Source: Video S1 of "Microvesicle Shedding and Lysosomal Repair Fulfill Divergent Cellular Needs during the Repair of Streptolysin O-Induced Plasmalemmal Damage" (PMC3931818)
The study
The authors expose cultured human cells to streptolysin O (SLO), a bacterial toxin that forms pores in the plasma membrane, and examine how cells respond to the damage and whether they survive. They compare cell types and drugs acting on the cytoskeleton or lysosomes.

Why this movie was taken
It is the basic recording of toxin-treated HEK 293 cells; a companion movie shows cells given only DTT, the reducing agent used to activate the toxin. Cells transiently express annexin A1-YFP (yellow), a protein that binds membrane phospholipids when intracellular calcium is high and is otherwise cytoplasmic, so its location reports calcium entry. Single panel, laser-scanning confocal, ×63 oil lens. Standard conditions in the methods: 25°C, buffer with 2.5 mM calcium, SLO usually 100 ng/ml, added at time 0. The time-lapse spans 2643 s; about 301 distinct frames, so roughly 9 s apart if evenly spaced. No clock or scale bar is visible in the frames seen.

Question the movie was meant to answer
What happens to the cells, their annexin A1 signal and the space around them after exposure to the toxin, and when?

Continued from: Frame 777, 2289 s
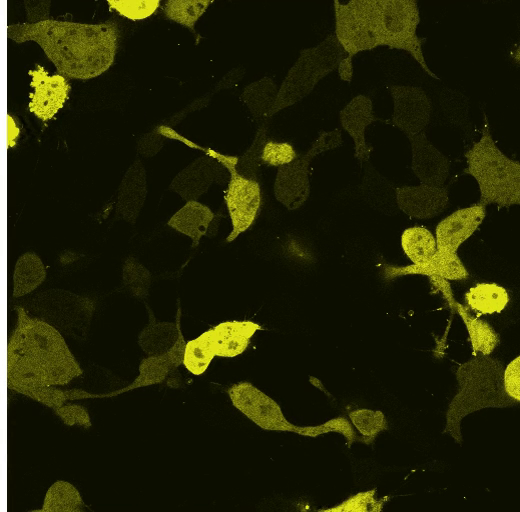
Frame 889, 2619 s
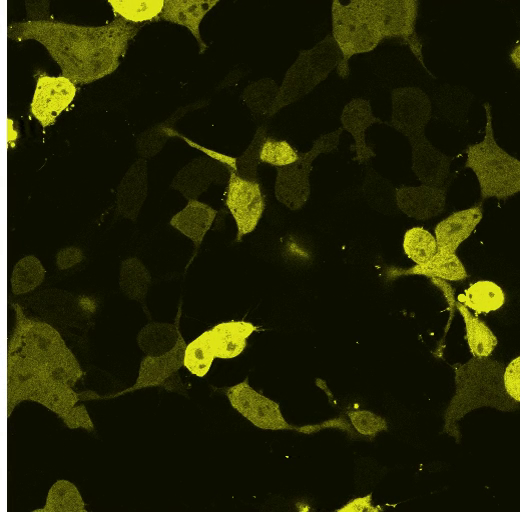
The two flare-ups noted just before this are over by about 2360 s, so recovery still seems possible some 40 minutes after SLO, but its speed cannot be judged. Most of the upper-left cell's grape-like blebs and the spindle cell's bright knobs vanish in the same scan, at 2301 s, together with an abrupt focal shift; the new slice may simply miss many of them. Blebs left at the cell's upper end shrink gradually from 2301 to about 2360 s, better evidence of real retraction or shedding. It then keeps a smoother, angular outline, still full of annexin A1-YFP, and the spindle's process stays evenly labelled. Resealing, calcium extrusion and a rebuilt actin cortex would explain this.

That cell's tail is drawn out as a short bright thread from about 2345 to 2510 s, then breaks into beads by 2619 s, a plausible way for labelled membrane to be left outside. Small bright specks gather on one side of the spindle cell body and persist. The hollow ring near the cluster, now paired with another, stays visible to about 2590 s and is only fainter at 2619 s.

Recovery is not final: the bright cell beneath the cluster puts out a new round bleb by 2619 s. No labelled cell has clearly emptied.

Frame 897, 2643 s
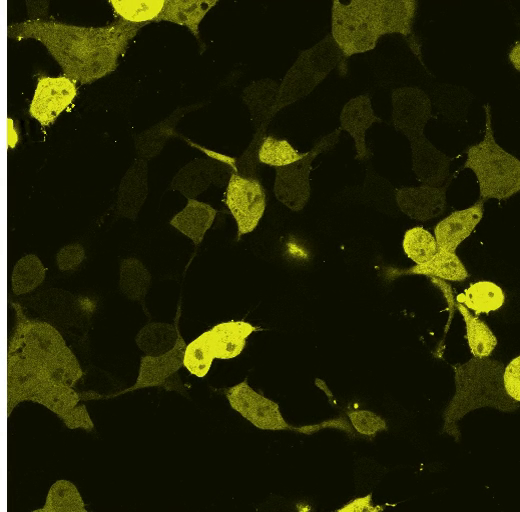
The HEK 293 cells end the recording largely intact, and these last 24 seconds bring no convincing new response to SLO. Annexin A1-YFP stays diffuse in the unsaturated cells. The spindle cell's process loses its far end while its body widens, and the central glow sharpens, so the focal plane has probably risen slightly; the process should not be read as retracting. Isolated specks in the open space fade, which fits focus or drift of free membrane fragments.

The bright cell beneath the cluster still carries its round bleb, and small beads cling to the upper-left cell's edge without a new bout of large blebs. Injury is therefore still being managed rather than finished.

Over 44 minutes, labelled cells blebbed out of step, often recovered and sometimes relapsed, and none clearly emptied. That fits repeated, mostly local damage met by resealing and cortical rebuilding, with some membrane probably shed. Actual pores, calcium levels and sealing were not seen directly, and unlabelled cells could have lysed unnoticed.

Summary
SLO pores let calcium into cells. Moderate entry can drive actomyosin contraction and blebbing, whereas a larger rise moves annexin A1 onto membranes. Pumps, resealing, shedding and cortical rebuilding oppose this.

These HEK 293 cells showed no convincing response through 94 s. By 165 s the very bright upper-left cell had narrowed, and the cell beneath the cluster was blebbing. A dim spread cell blebbed by 313 s and others by 566 s, out of step. From 566 s the bottom cell gathered annexin at separate edge spots, with a brief flare at 661-667 s, and left bright fragments outside. The cluster's left cell and the right-edge cell blebbed from about 755 s, then smoothed, and the latter spread again by 1398 s. The spindle cell's process flared from 1422 s; one bleb was a hollow ring at 1451 s and evenly filled by 1457 s, and the process had rejoined the body by 1678 s. The upper-left cell relapsed around 2201-2295 s and looked smooth by 2360 s, partly through a focus jump. At 2643 s most labelled cells kept diffuse annexin and none had clearly emptied, though the cell beneath the cluster still carried a bleb. Resealing and calcium were inferred, and focus shifts complicated many shape changes.

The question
The movie answers largely. Cells narrow and bleb from about 165 s, in staggered and sometimes repeated bouts, and many recover. Annexin A1 moves to membrane only locally and briefly: bottom-cell edge (566-667 and 2183 s) and spindle process (1422-1451 s, possibly 2265-2295 s). No cell shows the whole-cell move to plasma and nuclear membranes that many HEK 293 cells show in another SLO recording from the same study, so the labelled cells here were probably injured below the lytic level. Beads, specks and hollow spheres appear outside cells (about 600, 840, 1380-1392, 1752-1900 and 2619 s), and small labelled points roughly doubled. One bottom-cell fragment separated from the edge at about 600-615 s, the nearest to a seen release. In the DTT-only companion, cells show no round blebs or local flares in the frames compared and these points do not increase, which supports the toxin as cause, although those cells also narrow and lose signal as focus drifts. Saturation, focus changes and unlabelled cells leave weak binding and unseen lysis uncertain.

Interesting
1. During the spindle flare the body lost about a fifth of its annexin and regained it as the bleb shrank, while neighbours did not fade. A process with a constricted neck may confine calcium and trap annexin until calcium falls. Confidence is moderate to high for the first event, low for the second. Calcium imaging with a membrane marker and z-stacks would test this.

2. Individual cells bleb, smooth and bleb again. This could mean new or unrepaired pores, or self-sustaining cortical cycles; in other work expanding blebs take in calcium through the cell's own channels [PMC7817837]. Confidence is high for recurrence, low for cause. Washing out unbound toxin, then recording calcium, dye entry and cortical actin, would separate these.

3. Labelled membrane may reach the outside by two routes: annexin-rich edge spots that become detached fragments (bottom cell), and retraction tails that bead (upper-left cell, from about 840 s and again at 2510-2619 s). Not all debris need be repair-related shedding. Confidence is moderate for both appearances, low for their function. Faster z-stacks with membrane and toxin labels would show which fragments detach and carry pores.

